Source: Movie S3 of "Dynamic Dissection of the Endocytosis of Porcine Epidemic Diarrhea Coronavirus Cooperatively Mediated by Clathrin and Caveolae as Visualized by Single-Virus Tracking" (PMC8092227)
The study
The authors label PEDV particles with a fluorescent membrane dye and follow single particles in living Vero CCL81 (monkey kidney) cells, to learn how the virus gets into cells and where it goes afterwards.

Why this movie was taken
To see one virus particle and two endocytic coat proteins together in the same cell. Cells coexpress Cla-EGFP (clathrin light chain; green) and Cav1-mKO2 (caveolin-1, marks caveolae; shown white). PEDV carries the lipophilic dye DiD (red). Virus was added at an MOI of 50 and held at 4°C for 30 min to synchronize infection; imaging was at 37°C. Four separate examples, labelled a to d, are shown side by side as small cropped fields. Panel a is confocal; b is TIRF, which collects signal only near the cell membrane; for c and d the paper is inconsistent (TIRF or confocal). Frames were deconvolved and Gaussian filtered. No clock or scale bar is visible in the sample frames; frame interval not stated.

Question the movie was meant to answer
How do the red particle, the clathrin signal and the caveolin-1 signal behave relative to one another over time in each panel, and how does the particle move?

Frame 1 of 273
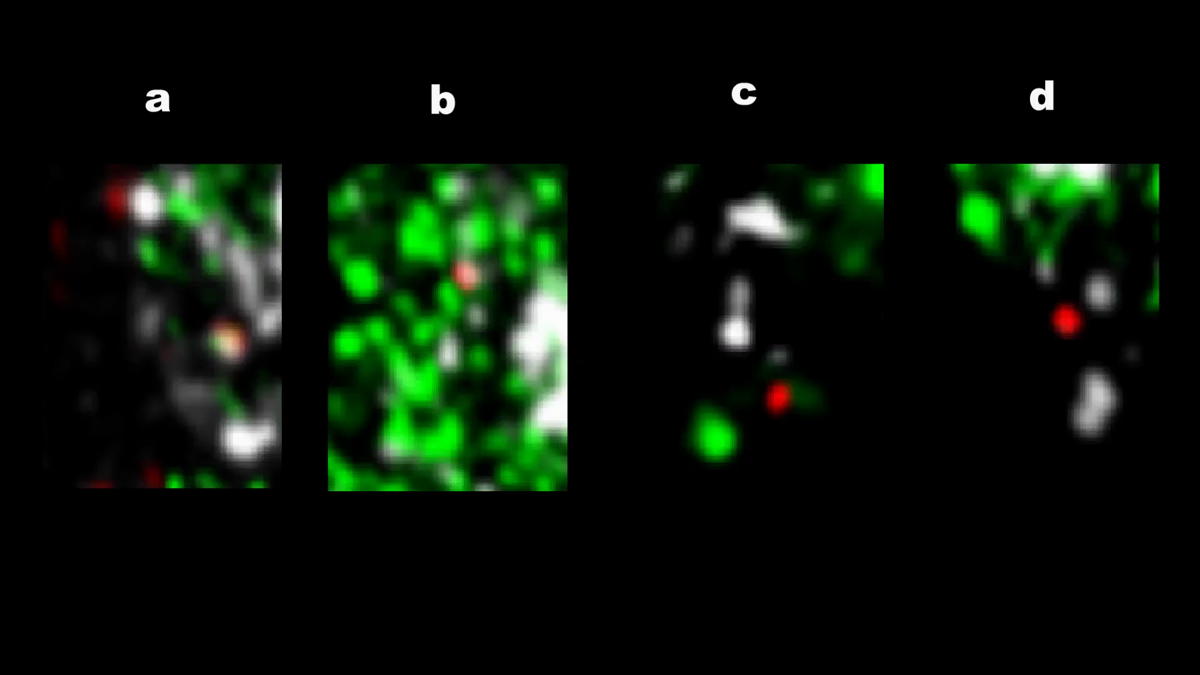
PEDV, an enveloped coronavirus, must be carried or fused across the Vero cell's plasma membrane, and this experiment asks which endocytic coat handles each particle. Clathrin normally assembles on the inner membrane face, bends it into a pit, and is stripped off within seconds of scission, typically a minute or so after assembly begins. Caveolin-1 is more stably embedded in flask-shaped caveolae and often stays with the vesicle after budding. A clathrin signal that rises and vanishes on a virus would therefore suggest a pit forming and uncoating, whereas caveolin travelling with it would suggest a caveolar carrier. DiD marks the viral envelope, so its spot alone cannot say whether the virus is inside.

The four particles begin in different states. In a, the virus coincides with both clathrin and caveolin-1, their signals slightly offset within one spot. In b, it overlaps caveolin-1, which is sparse enough in most of this field to make chance less likely, while the crowded clathrin structures around it could overlap it by chance. In c, the virus carries no clear coat, though a faint clathrin patch lies beside it; in d, it sits bare between caveolin-1 structures. Because light microscopy blurs neighbours closer than roughly 200 nm, the double overlap in a could be one mixed site or two adjacent ones; shared movement would be stronger evidence.

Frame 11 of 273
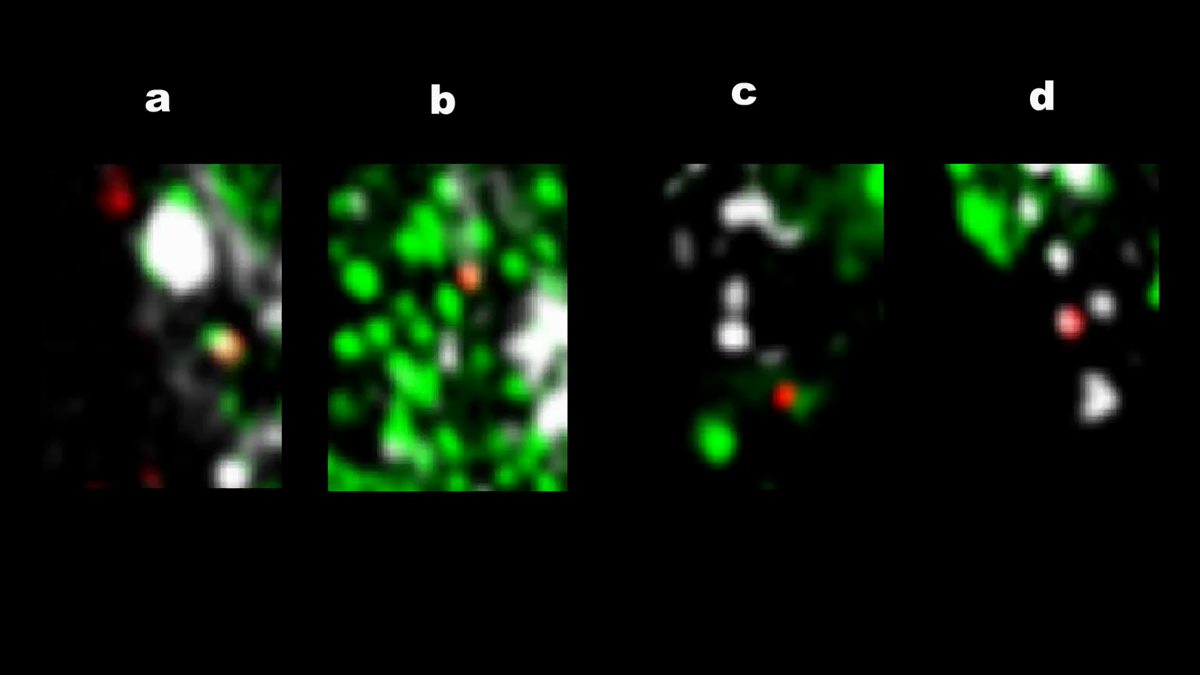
Caveolin-1 appears to be gathering at the virus in d: the particle was bare through the middle of the interval and now carries caveolin-1 signal while hardly moving. The neighbouring caveolin-1 structures are all still there, so none of them has simply merged with it. Caveolin-1 probably came from the surrounding membrane, or a carrier moved in from another depth. It must persist to count as more than a brief encounter.

In b, the virus also stays put, but its signal shifts from mostly caveolin-1 toward some clathrin, which may be chance overlap with the crowded pits around it. In c, the clathrin beside the virus dims and then returns, now touching one edge, so a pit forming there is possible but unproven.

In a, clathrin and caveolin-1 stay with the virus through small shifts, which favours a real association. Clathrin now bulges to one side, suggesting adjoining coats rather than one mixed coat. A large caveolin-1-rich body has arrived nearby without displacing them.

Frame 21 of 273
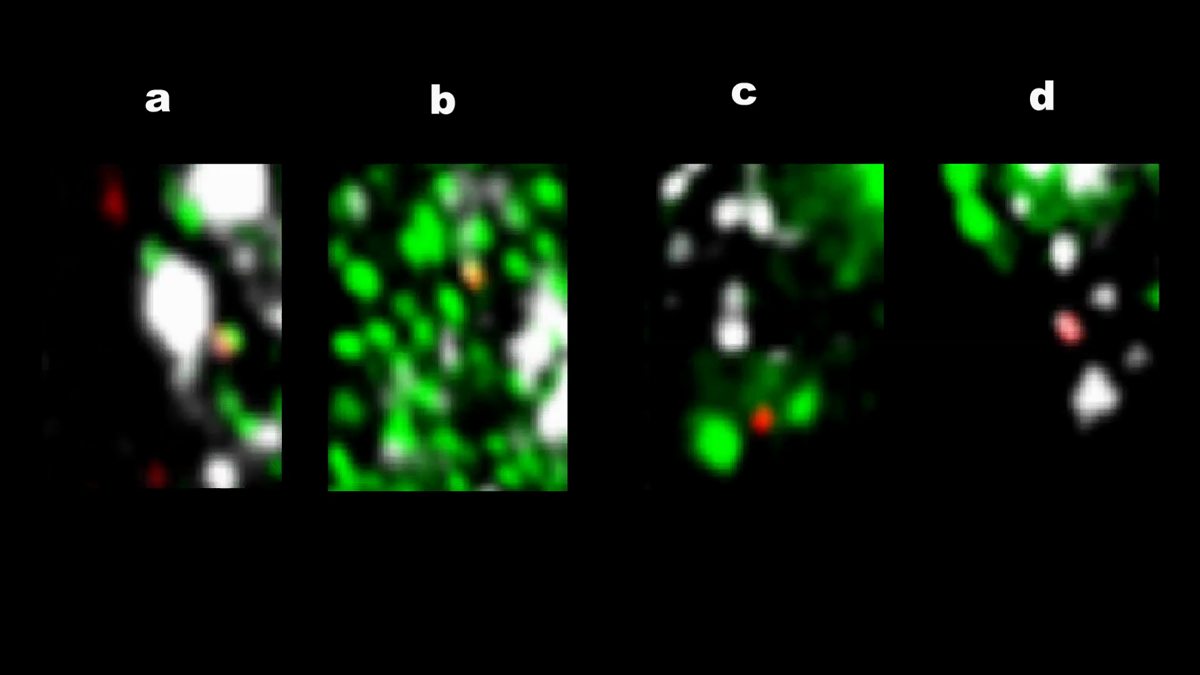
In c, the virus is moving away from the clathrin site rather than being captured by it. The patch it touched sharpens into a bright, discrete clathrin structure, but the particle slides steadily toward the larger clathrin structure on its other side, while nearby caveolin-1 stays in place. This weakens the earlier idea of a pit forming under the virus; it is probably still drifting on the membrane with its receptor.

In d, caveolin-1 persists on the virus through small shifts and now covers it more evenly, so a passing encounter is less likely. In b, the virus stays anchored while clathrin overlap strengthens, consistent with early coat recruitment, though neighbouring pits could still contribute.

In a, both coats remain with the virus, but clathrin changes sides around it. That argues against my earlier picture of fixed, adjoining coats: the complex may be turning, or moving between sequential colour exposures. The large caveolin-1-rich body now almost touches it.

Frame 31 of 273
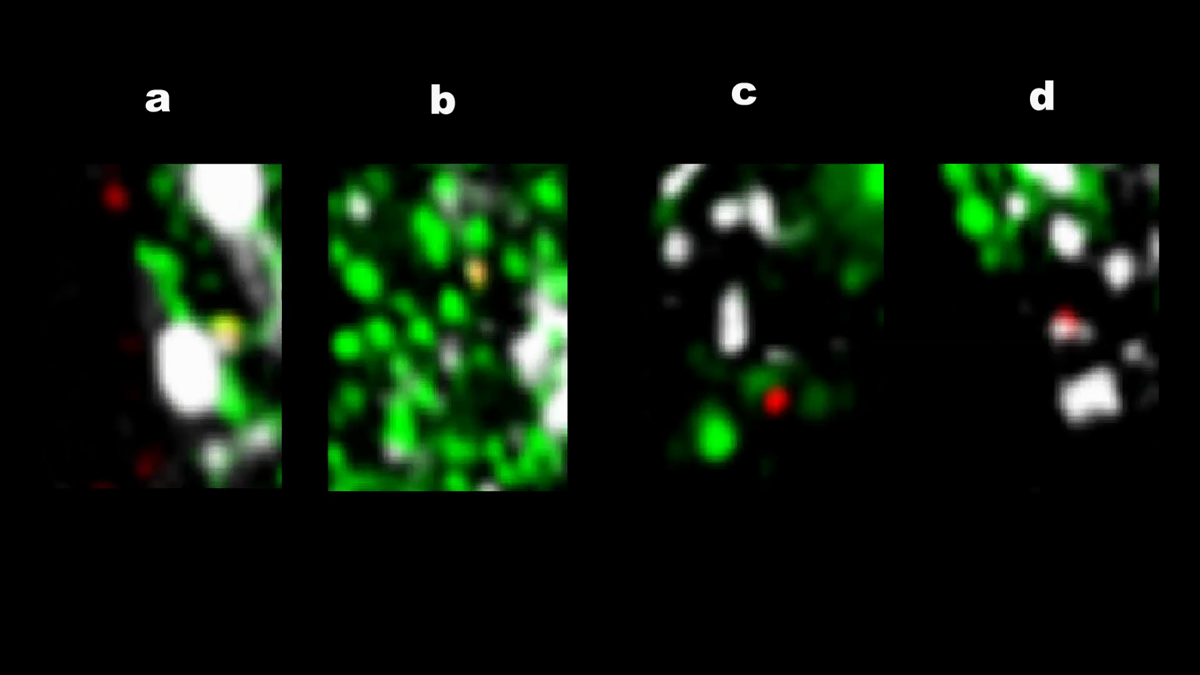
In c, the virus has reversed course, so my earlier reading of a steady slide toward the larger clathrin structure was too strong. It moves back into the patch it had left and briefly overlaps clathrin, but this overlap is lost again as the formerly bright structure beside it fades to a weak haze. The virus is probably wandering in a small membrane region, with no stable coat yet.

In a, clathrin disappears from the virus and then returns, while some caveolin-1 remains at its edge. Final uncoating would not reverse like this; movement between colour exposures or out of focus, or contact with another clathrin structure, fits better. The virus stays beside the shifting caveolin-rich body.

In d, caveolin-1 is still in contact but now sits mostly to one side, suggesting a tethered neighbour or a turning complex rather than an even coat. In b, the virus barely moves and keeps its mixed overlap.

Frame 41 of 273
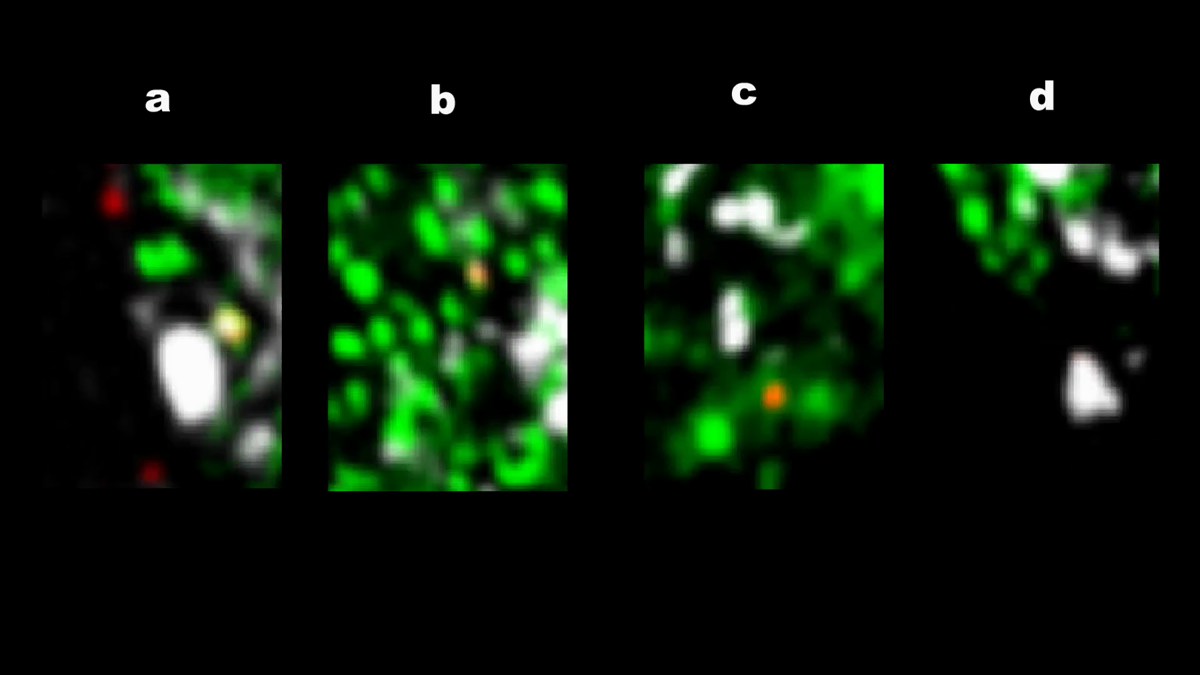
In d, the virus and its caveolin-1 appear to have joined the larger caveolin-1 structure nearby. The particle travels toward it and first sits at the tip of an extension reaching out from it. The virus then almost vanishes beneath the strong caveolin-1 signal, while the small caveolin-1 spot it carried is no longer separate. Moving together favours a caveolar carrier docking or fusing with a larger caveolin-rich compartment, but close stacking would look the same. The virus is probably masked rather than lost.

In c, the virus stops wandering and gains clathrin signal in two successive steps. This could be a pit starting beneath it, although the surrounding clathrin haze also brightens, so a discrete coat is not yet proven.

In a, the virus briefly separates toward one side of its clathrin–caveolin-1 spot, then realigns, supporting a persistent complex seen with small movements between exposures. In b, the virus stays anchored with its mixed overlap essentially unchanged.

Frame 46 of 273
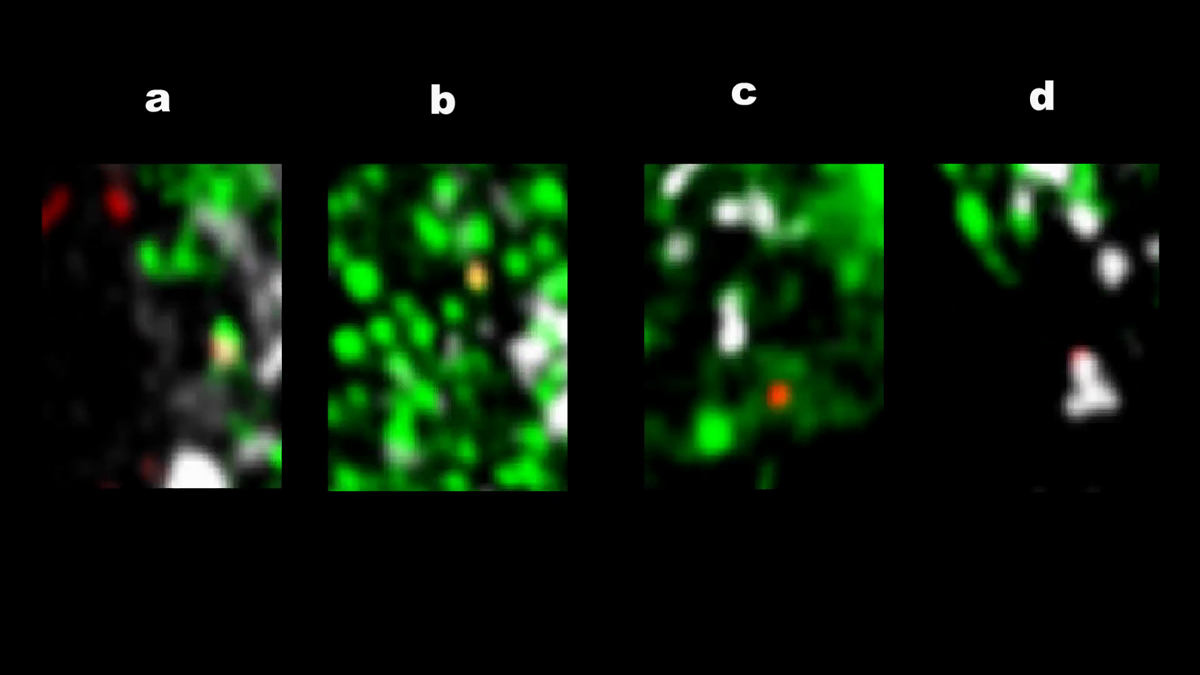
In a, the virus–clathrin–caveolin-1 complex proves independent of the large caveolin-1-rich body beside it. That body moves well away, while the virus shifts only slightly and keeps both coat signals. The caveolin-1 on the virus is therefore not just glare from its neighbour. Clathrin now caps one side, with virus and caveolin-1 together on the other, again fitting a small complex that turns or moves between colour exposures.

In d, the virus reappears at the tip of a caveolin-1 extension, so it was masked rather than lost. It is still attached to the larger structure, but its position at the edge favours docking or tethering over complete mixing into the compartment.

In c, the virus holds its place but loses much of its clathrin overlap as the neighbouring patch fades. The two-step gain I noted was probably fluctuating local clathrin, or at most an abortive pit. In b, the virus remains anchored with its mixed overlap.

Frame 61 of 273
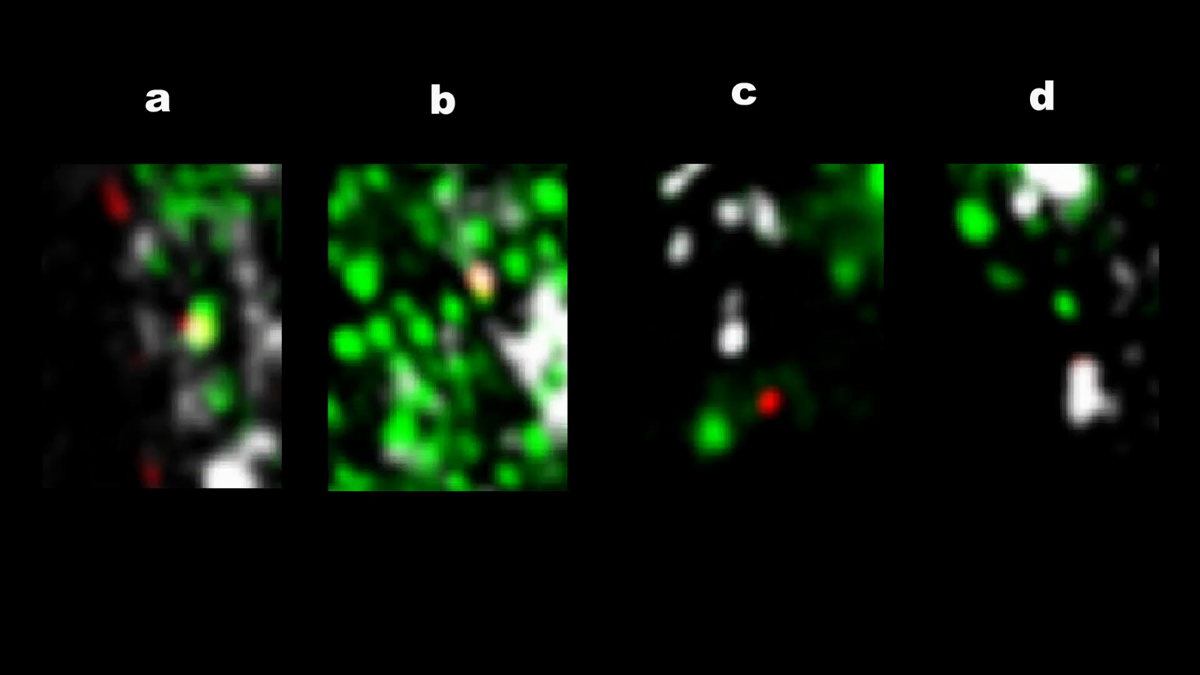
In b, caveolin-1 builds up on the virus without displacing clathrin. The virus shifts by only about half its own width while its caveolin-1 overlap rises by half or more and stays raised, giving a pale triple overlap. Clathrin keeps the level it had reached and now lies toward one edge as a small spot of its own. The site therefore probably holds both proteins side by side, which neither completes nor rules out the clathrin recruitment I suggested; the crowded pits still leave some chance overlap possible.

In a, virus, clathrin and caveolin-1 shift together away from the neighbouring caveolin-1 strand after briefly touching it, which strengthens the case for one physical complex. The virus swaps from one side of the clathrin to the other, and caveolin-1 fluctuates, so turning or movement between colour exposures still fits.

In d, the virus stands out clearly on the caveolin-1 body, then is again nearly masked as that body becomes more compact. It remains docked; a clathrin spot appearing nearby does not reach it.

In c, residual clathrin overlap flickers and then fades with the surrounding haze, leaving the virus essentially bare.

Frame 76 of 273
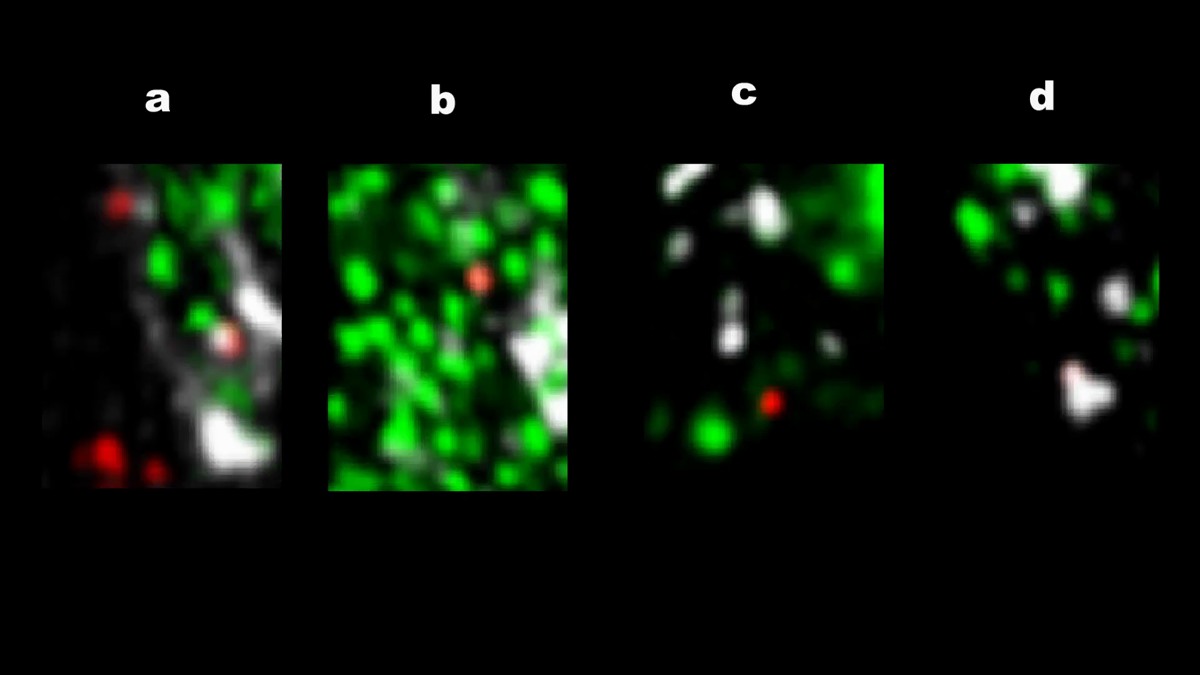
In a, the virus appears to be parting from clathrin while keeping caveolin-1. The mixed spot first holds together, then clathrin pulls out as a discrete neighbour, leaving the virus mainly with caveolin-1. Because this clathrin stays as an intact spot, separation of two adjoining structures fits better than a coat being stripped in place. My single, turning complex is therefore less secure, though clathrin has returned before. A second DiD-labelled particle briefly lies against the virus and is then gone from its side, so a swap of identity is possible, but the caveolin-1-bearing spot seems continuous.

In b, clathrin drops sharply from the virus after holding there for several intervals. It peaks, then falls to about a third in one step; caveolin-1 dips with it but returns to its usual level by the end. The neighbouring clathrin spots remain, so this is a local loss. Because the virus stays where it was, an abandoned pit or passing contact fits better than completed entry, though uncoating at the same spot cannot be excluded.

In d, the virus stays at one corner as the caveolin-1 body reshapes, supporting firm docking. In c, it remains bare and makes one brief excursion of most of its own width before returning, so it is still held loosely in a small membrane region; a newly visible caveolin-1 spot does not touch it.

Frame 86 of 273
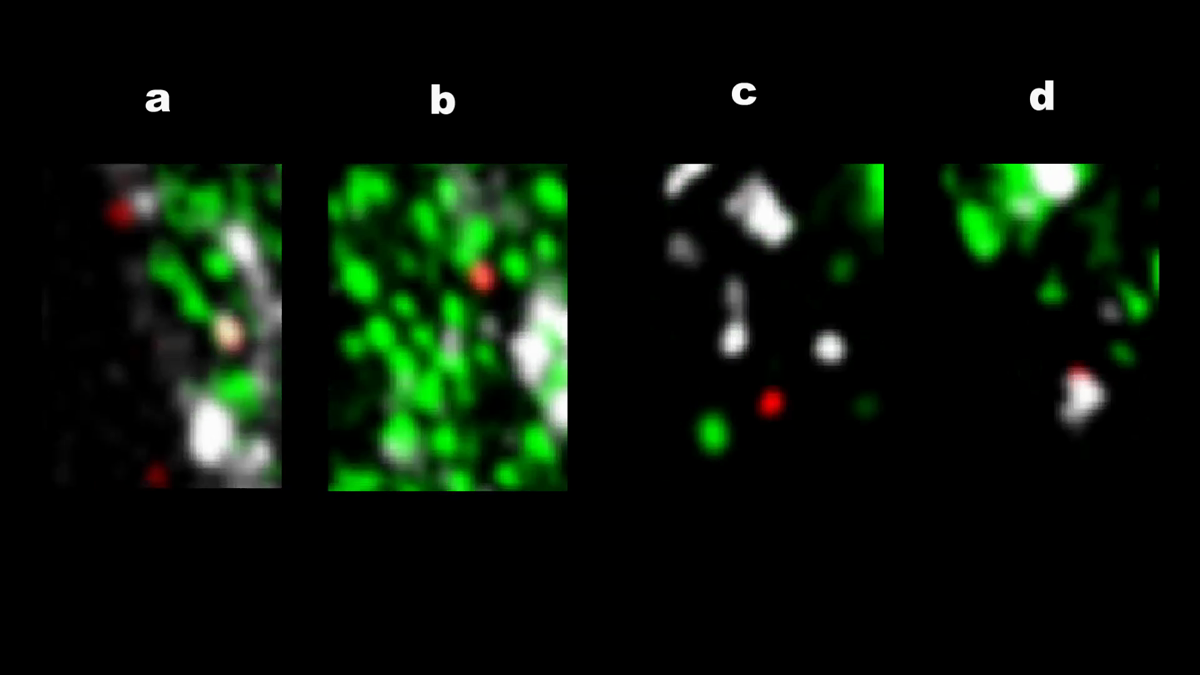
In a, the virus draws closer to clathrin again, so the parting I described was not lasting. The neighbouring clathrin spot stretches into a short strand whose tip reaches the virus, while the virus barely moves. Its signal evens out into a pale triple overlap with a stronger clathrin contribution, and caveolin-1 is retained. Clathrin is therefore probably coming and going at a site where caveolin-1 is the steadier partner. The strand could be a clathrin-bearing tubule or several pits or vesicles in a row, and blur at its tip may account for some of the overlap.

In d, the caveolin-1 body contracts and the virus, nearly masked partway through, emerges more clearly on its upper edge. Holding an edge through this reshaping again favours docking over mixing into the body.

In c, a nearby caveolin-1 spot brightens and the clathrin haze clears, yet the virus stays bare and still, so coat proteins nearby are not enough for capture. In b, the virus remains anchored with little clathrin but keeps a caveolin-1 overlap that weakens toward the end, so caveolin-1 may be the steadier partner there as well.

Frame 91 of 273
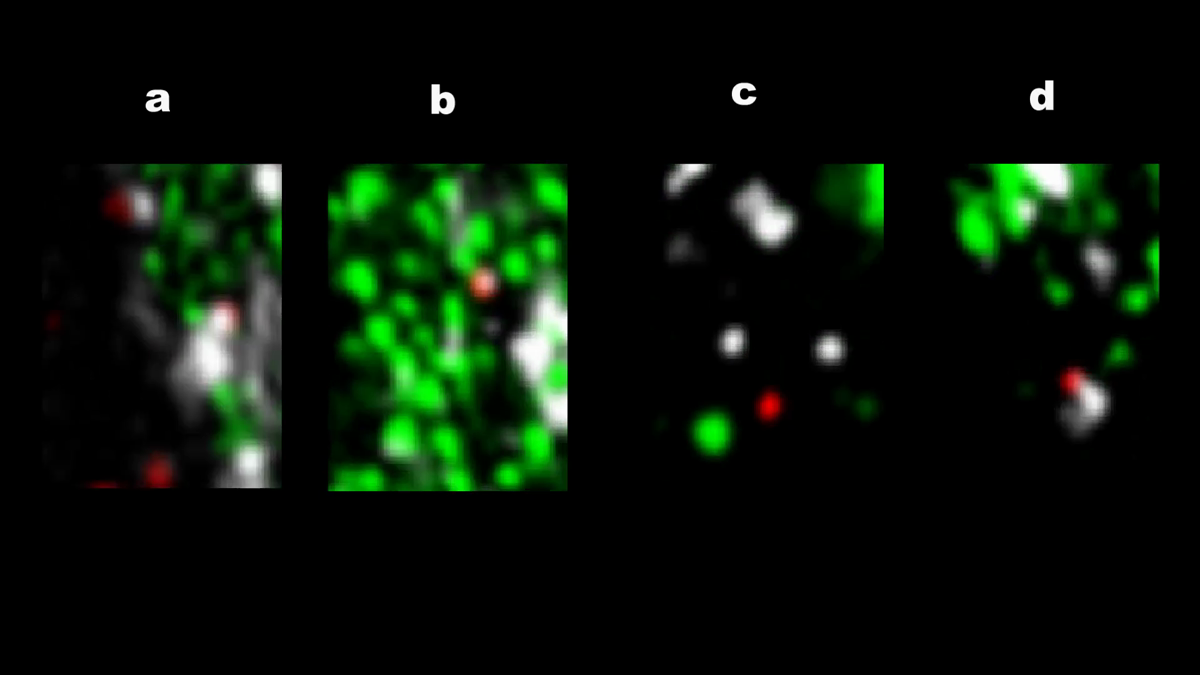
In a, the virus now sits at the tip of a large caveolin-1-rich body, which has probably moved up to meet it, since the virus itself shifts only slightly. Caveolin-1 is continuous from the body to the virus, with DiD showing along the outer edge, much like the docked particle in d. This could be tethering or early fusion of a caveolar carrier with a larger compartment, but it could also be close stacking, and this body came near and left before. The clathrin strand has broken into weaker pieces, leaving one spot beside the complex. Clathrin therefore again looks like the less steady partner, although a change in focal depth could contribute.

In d, the virus stands out further at the edge of its caveolin-1 body while still touching it, so it has not mixed in. In b, the anchored virus regains a pale caveolin-1-like overlap, so its coat signal is still fluctuating. In c, it stays bare and still as a neighbouring caveolin-1 extension disappears.

